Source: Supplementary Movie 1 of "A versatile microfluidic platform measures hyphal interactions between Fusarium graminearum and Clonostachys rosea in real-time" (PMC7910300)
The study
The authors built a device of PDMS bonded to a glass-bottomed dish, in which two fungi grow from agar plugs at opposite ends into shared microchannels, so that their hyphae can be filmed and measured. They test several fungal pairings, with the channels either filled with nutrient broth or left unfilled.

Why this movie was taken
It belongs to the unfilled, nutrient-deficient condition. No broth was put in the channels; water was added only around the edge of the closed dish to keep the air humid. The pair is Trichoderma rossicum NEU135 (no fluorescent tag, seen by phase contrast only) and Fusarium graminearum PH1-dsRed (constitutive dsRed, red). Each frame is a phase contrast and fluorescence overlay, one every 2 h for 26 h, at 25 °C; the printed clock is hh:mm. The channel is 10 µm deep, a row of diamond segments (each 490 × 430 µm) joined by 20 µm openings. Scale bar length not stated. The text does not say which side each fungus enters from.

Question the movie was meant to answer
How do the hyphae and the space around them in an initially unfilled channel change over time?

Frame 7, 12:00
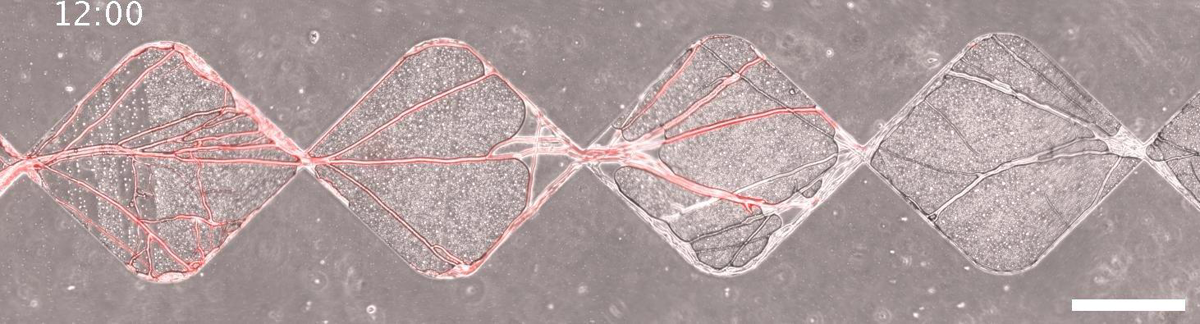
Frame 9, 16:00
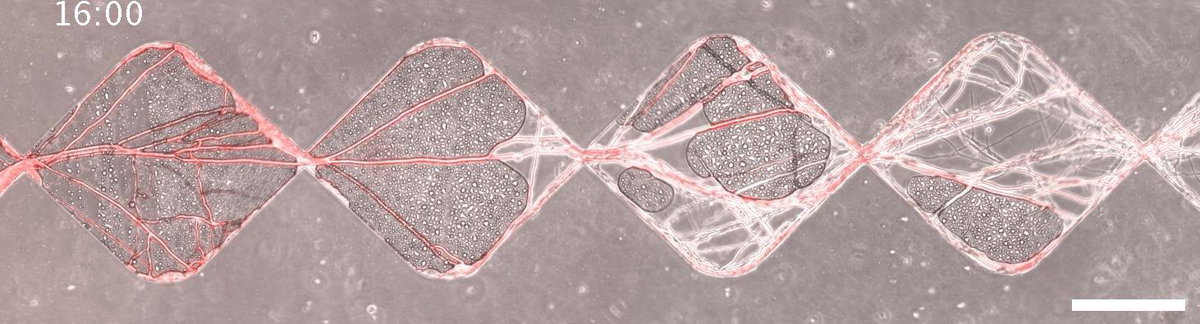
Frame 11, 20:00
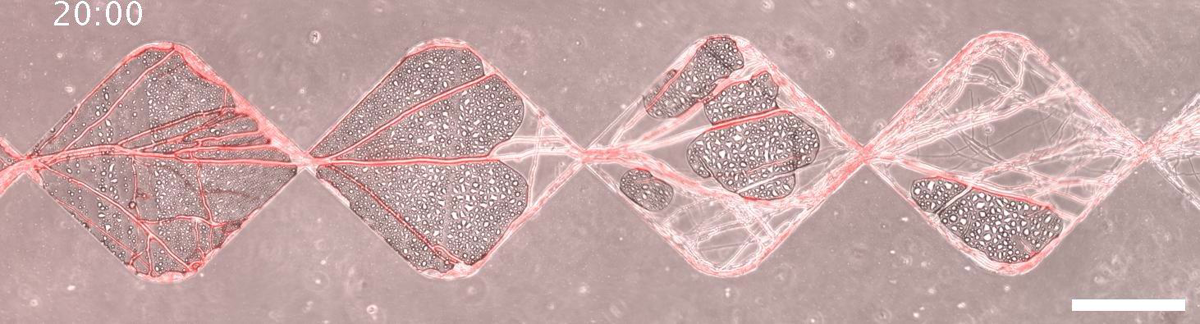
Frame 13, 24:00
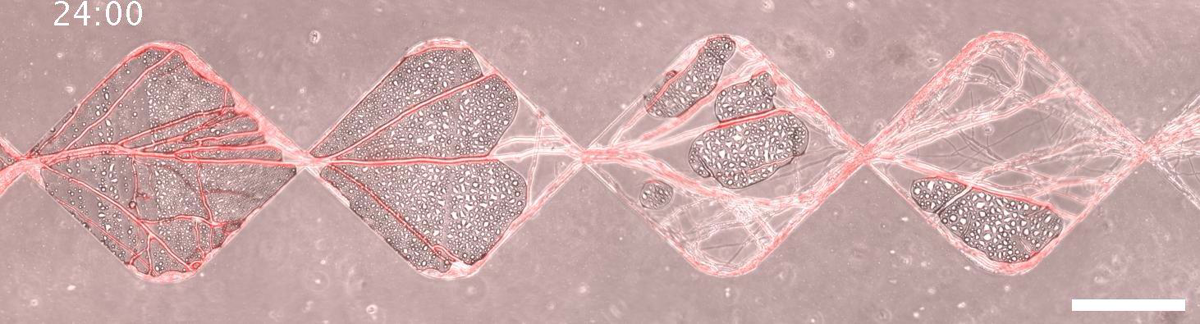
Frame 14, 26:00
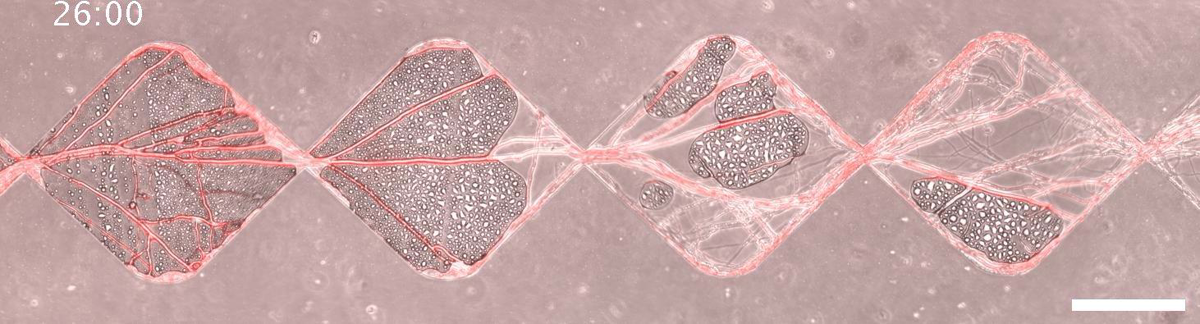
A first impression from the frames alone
Trichoderma's advance appears to stop at the encounter while Fusarium continues through its territory. Seen: untagged leaders crossed about one chamber per 2 h up to 10:00. Afterwards identifiable untagged strands reach only the liquid-filled corner of the second chamber and show no clear crossing of its air through 26:00. Fusarium meanwhile passes the same opening, crosses the third chamber and reaches the end chamber. The outcome is strongly asymmetric although Trichoderma arrived first. Established: Trichoderma species are often antagonists or mycoparasites of other fungi, so one might have expected the reverse. Inference: Fusarium may inhibit Trichoderma tips, or Trichoderma may exhaust its supply, be held by the meniscus, or switch from exploration to interaction. Untagged hyphae hidden alongside dsRed bundles cannot be excluded.

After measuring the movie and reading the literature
Trichoderma halts where Fusarium meets it; Fusarium continues
When the two fungi meet in one narrow air-filled channel, the front of Trichoderma is not seen to go any further, while red Fusarium grows on through its ground, as the source paper already reports and plots.

The test that would decide this cannot be run here: Trichoderma has no tag, frames are 2 h apart, and no movie shows this channel without Fusarium. What follows is one encounter in one channel, and its cause is untested in the movie.

Trichoderma often wins against Fusarium on plates, so its halt looks surprising. The pattern is largely real, but the source paper already reports it. The untagged front enters from the right and reaches the central opening at 10:00, moving at roughly 280 and then 190 µm/h. Red Fusarium covers about 865 µm between 08:00 and 10:00 and then stands 70-110 µm away. By 12:00 it has passed the opening and crossed chamber 3, and by 14:00 it is well into chamber 4. In 8 of 8 later frames no separate untagged strand crosses the air of chamber 2.

Two results go against the first reading. The corner strands taken for Trichoderma are mostly red: 93% of bright pixels at 12:00, against 0-4% in untagged regions. Trichoderma's last certain position is therefore the opening. Nor does all untagged growth stop at once. In two windows of chamber 4, 2 of 2 free-ended branches lengthened between 14:00 and 16:00, and 2 more segments appeared by 18:00. Only 2 of these 4 pass a line test clearly, and none visibly changes after 20:00.

The best explanation is a local halt of the front on meeting Fusarium, about 70% likely. In the paper, Trichoderma alone crosses many unfilled segments, and in side channels the type of encounter has no significant effect. This argues against the meniscus, exhausted supply or a strong volatile. It does not separate a diffusible inhibitor from a faster rival filling the passage, or from colonies simply stopping when they meet. Hidden strands in red bundles remain possible, and the authors also measured Trichoderma by phase contrast, so their zero may share that limit.

The paper states a 'full stop' of T. rossicum, plots it in Fig. 2c and Supp. Fig. 4c with n=6, shows it in Fig. 2f, and repeats it on agar. The two other movies hold a different pair and cannot test it.

What remains as new is small: in one channel, a few untagged branches kept lengthening for some hours behind the halted front. Tagged Trichoderma filmed every few minutes would settle it.

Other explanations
1. Ordinary stopping when any two colonies meet. For: self-pairings grow until they meet. Against: Fusarium itself continues. Not excluded; it overlaps with the best explanation.

2. Detection failure: Trichoderma goes on unseen in dsRed bundles. For: no tag, bright clipped halos, corner strands mostly red. Against: no separate untagged strand in 8 of 8 frames, while the same view shows such strands clearly in chambers 3-4. About 15%.

3. Volatile or systemic inhibition. For: the paper suggests volatile or diffusible molecules. Against: no significant effect in control channels of the same devices; branches lengthen beside Fusarium. About 10%.

4. Supply exhausted. For: no nutrient in the channel; watched branches are static after 20:00. Against: control-channel Trichoderma reaches about 7 mm in the same condition. About 5%.

5. Meniscus holds the tips. For: a liquid edge lies at the corner at 10:00. Against: two openings and an air chamber were crossed in the preceding hours, and many when alone. About 5%.

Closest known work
PMC7910300 (source, opened): same pair, device, condition and outcome, n=6. Left as new by the movie: only the 2-h timing and place of one encounter, and a few branches that lengthen behind the halted front.

PMC5127131 (passages opened): eight Trichoderma strains suppress F. graminearum by 73-77% on PDA. Opposite outcome, other species, nutrient-rich plate.

PMC12295510 (passages opened): 13 of 28 Trichoderma strains arrest and overgrow F. graminearum; Fusarium supernatant did not significantly affect most strains. Opposite or mixed outcome on agar.

PMC9735881 (search summary only): Trichoderma inhibits other Fusarium species on plates.

The T. rossicum search returned no paper identifiable as this species against Fusarium.

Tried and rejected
Corner strands of chamber 2 as untagged Trichoderma: rejected, mostly dsRed-positive.

Drift and reddening background as artefacts: drift below 3 px; mean red rises from 140 to about 200, handled by local background. Late red fractions stay unreliable through clipping.

First line test for branch extension: misplaced, uninformative. Repeated with placed lines, two empty controls and a red control; 2 of 4 segments clear.

Meniscus and supply as sole causes: disfavoured by checks. Movies 2 and 3 as repeats: different pair, no test.

